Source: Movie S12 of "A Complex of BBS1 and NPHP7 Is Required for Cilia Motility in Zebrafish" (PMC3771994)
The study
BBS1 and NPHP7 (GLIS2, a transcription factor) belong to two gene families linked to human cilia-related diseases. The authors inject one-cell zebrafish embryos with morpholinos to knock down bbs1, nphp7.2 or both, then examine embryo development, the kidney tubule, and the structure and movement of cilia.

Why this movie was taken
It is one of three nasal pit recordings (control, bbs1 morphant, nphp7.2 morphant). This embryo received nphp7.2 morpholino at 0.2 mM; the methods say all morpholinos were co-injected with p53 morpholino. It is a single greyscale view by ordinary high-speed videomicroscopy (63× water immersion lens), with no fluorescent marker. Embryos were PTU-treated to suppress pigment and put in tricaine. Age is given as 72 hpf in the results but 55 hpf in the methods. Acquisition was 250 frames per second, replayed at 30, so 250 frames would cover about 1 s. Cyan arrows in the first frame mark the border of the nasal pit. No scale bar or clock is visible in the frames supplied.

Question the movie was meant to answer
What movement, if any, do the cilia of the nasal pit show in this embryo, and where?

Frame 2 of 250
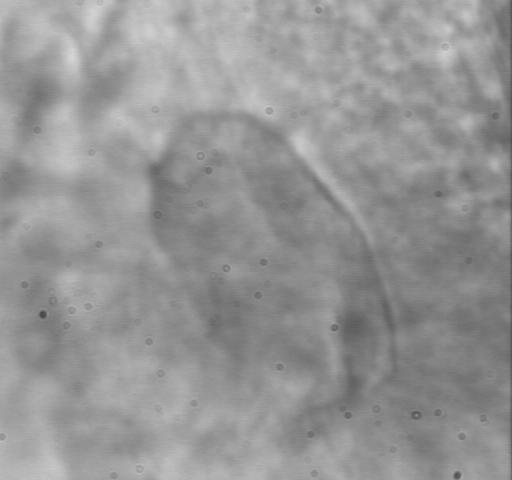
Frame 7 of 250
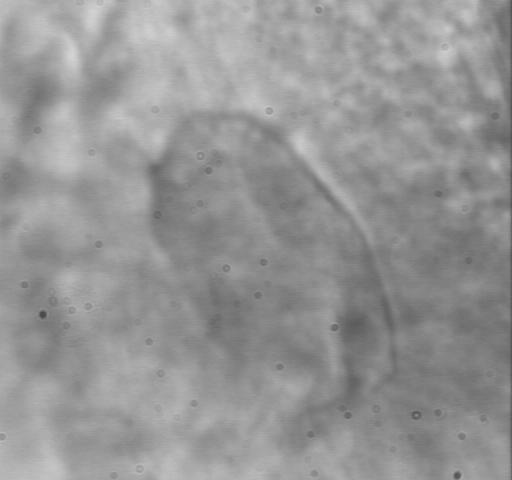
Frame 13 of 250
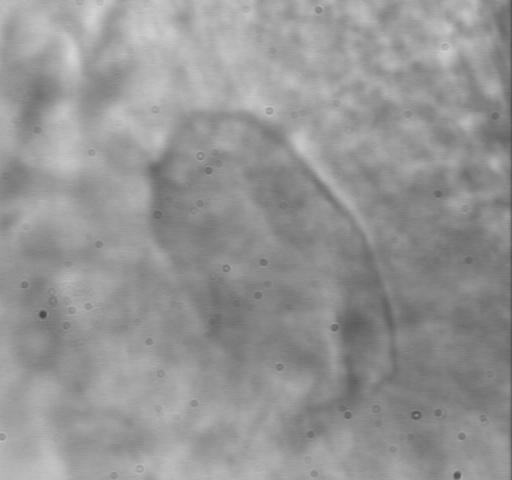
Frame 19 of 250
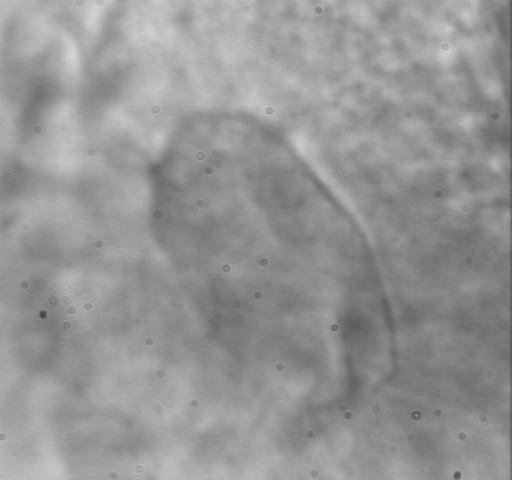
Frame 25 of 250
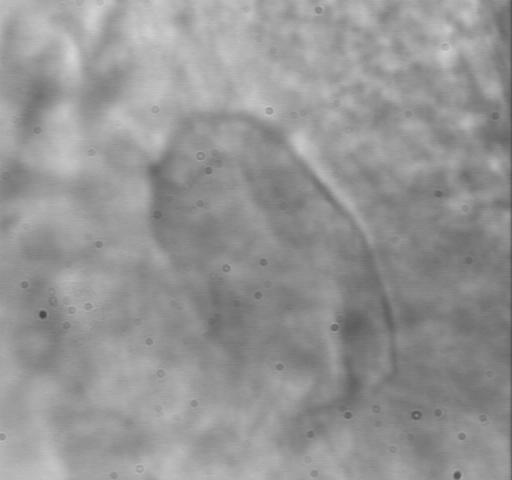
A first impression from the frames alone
Cilia beat at the curved end, while the neighbouring flank shows no stroke all second. Under the curved rim a pale patch flares and moves toward the pit interior nine times. The continuous flank next to it stays at the level of still tissue for about eight of the tuft's cycles. Uniform loss of ciliary power should weaken the whole border, so patchiness hints at cell-by-cell differences: uneven morpholino dose, later maturation of flank cells, or loss of multiciliated fate there. NPHP7/GLIS2 is a transcription factor, so a fate or gene-expression effect is plausible. The reported age is also ambiguous (55 or 72 hpf), so delay is a real alternative. The pattern is seen; the cause is a guess.

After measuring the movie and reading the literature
Nasal cilia beat in patches beside silent flank
In one nphp7.2-knockdown fish, nasal cilia beat slowly in two patches of the pit's edge while the stretch between them shows no detectable beating, as the authors' movie caption ('preserved motility only in focal areas') already reports.

What cannot be settled comes first. Nobody stained this pit, filmed other depths or matched its stage and side to the control, so whether the quiet flank has still cilia, few cilia or cilia out of focus is untested.

What is seen is a patchy rim. Multiciliated cells normally beat around the zebrafish nasal pit. Here the curved end beats nine times in the movie, about 9 Hz with a harmonic near 18 Hz. A second patch, missed by the first reader, beats at 9-10 Hz lower on the same border. Between them lies the flank. Its raw flicker is an 11 Hz shake of the whole field, shared by three distant tissue regions. With the shake removed, all 7 flank bins stay below twice noise; all 7 are within the range of quiet tissue with two of three shake references, and 5 of 7 with the third, where two exceed the limit by at most 0.02. A pasted copy of the tuft's signal is detected at roughly 5-10% of its strength. The flank block itself sits above the 95% limit but below the 99% limit, so a very weak beat remains possible.

Counts also temper the claim. Beating is detected in 14 of 23 border bins here, 7 of 20 in the bbs1 morphant and 24 of 24 in the control. So more than half of this border still moves, and the tuft's 7-13 Hz power reaches the control's range; the higher-frequency power does not. Active pixels beat at a median of 9 Hz here, 11 Hz in the bbs1 morphant and 15 Hz in the control, 14 Hz before correction. These are three embryos, one per condition.

The likeliest explanation is the authors' own: knockdown impairs motility unevenly. Their caption says motility is preserved 'only in focal areas'. Absence of cilia is less favoured because other morphants show stained border cilia, but one nphp7.2 section has a sparse stretch. Delay stays open because two ages are stated. Geometry stays open because wild-type rims are themselves uneven, mostly lateral (PMC9940908).

I considered whether the ends of the rim are specially spared. Only 1 of 2 morphants fits: in the bbs1 embryo the small second patch lies 114 pixels from the sampled border, so I give this little weight.

The nearest paper is the source itself. What is left is a border map, beat frequencies and a vibration correction in one nphp7.2 embryo. The first reader's causes (uneven dose, late maturation, fate loss) cannot be told apart with this movie.

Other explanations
1. Focal plane, viewing side or rim identity, about 0.23. Wild-type multiciliated cells lie mostly on the lateral rim, with fewer medially and none anteromedially (PMC9940908). S12 has no side label and one plane. Against: the authors' arrows mark this border, its edge is sharp, and wild-type frequency maps persist over depth planes.
2. Developmental delay or malformed pits, about 0.13. For: 72 hpf in Results, 55 hpf in Methods; morphant pits look differently shaped. No stage series to test it.
3. Missing cilia or multiciliated fate on the flank, about 0.07. For: the sparse stretch in one nphp7.2 section. Against: continuous 3D staining in that group and the authors' statement that cilia form. Different embryos from the movie.
4. Random cell-to-cell morpholino dose: a possible cause within the main explanation. Neither supported nor excluded; no dose readout exists.
5. Vibration or noise creating the patches, below 0.02. They survive regression with each of three references and have their own harmonics. Vibration does explain the flank's raw flicker.

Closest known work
Nearest: PMC3771994 (opened, the source) states the focal motility of this very movie. Left over: beat frequency, extent along the border, the second patch and the vibration correction, all descriptive and n=1.
PMC9940908 (opened): wild-type 4 dpf nose; lateral-rim cells; frequency patches that match single cells; examples near 25 Hz. Same: local frequency domains. Differs: healthy, dense, no knockdown.
PMC8393663 (opened): wild-type pit beats near 20 Hz at 4 dpf with immotile cilia in the centre. Differs: normal immotile zone is central.
PMC10810531 (opened): foxj1a-positive multiciliated cells at the periphery; sensory cilia immotile. Context.
PMC4930099 (opened): wild-type GLIS2 prevents cysts after nphp7 depletion; questions a direct ciliary role. No nasal imaging in passages read.
PMC9270974 (opened; no match for 'olfactory' or 'nasal'; abstract read): delayed motility onset without Daw1, precedent for delay elsewhere.

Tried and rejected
Two-ended layout in both morphants: I first believed it; withdrawn, since S11's second patch is not on the sampled border and its lower border bins are silent. Raw band power on the flank: rejected as beating because it follows the 11 Hz shake. Mean-intensity peak count gave 7 tuft peaks, against nine in the first-component trace and kymograph. Interior spot near x 310, y 230: slow drift and noise, no clear beat. Phase coupling of the two patches: cross-correlation up to 0.64 at arbitrary lag over nine cycles, not interpretable. No literature hit for position-restricted motility in nasal pit morphants.

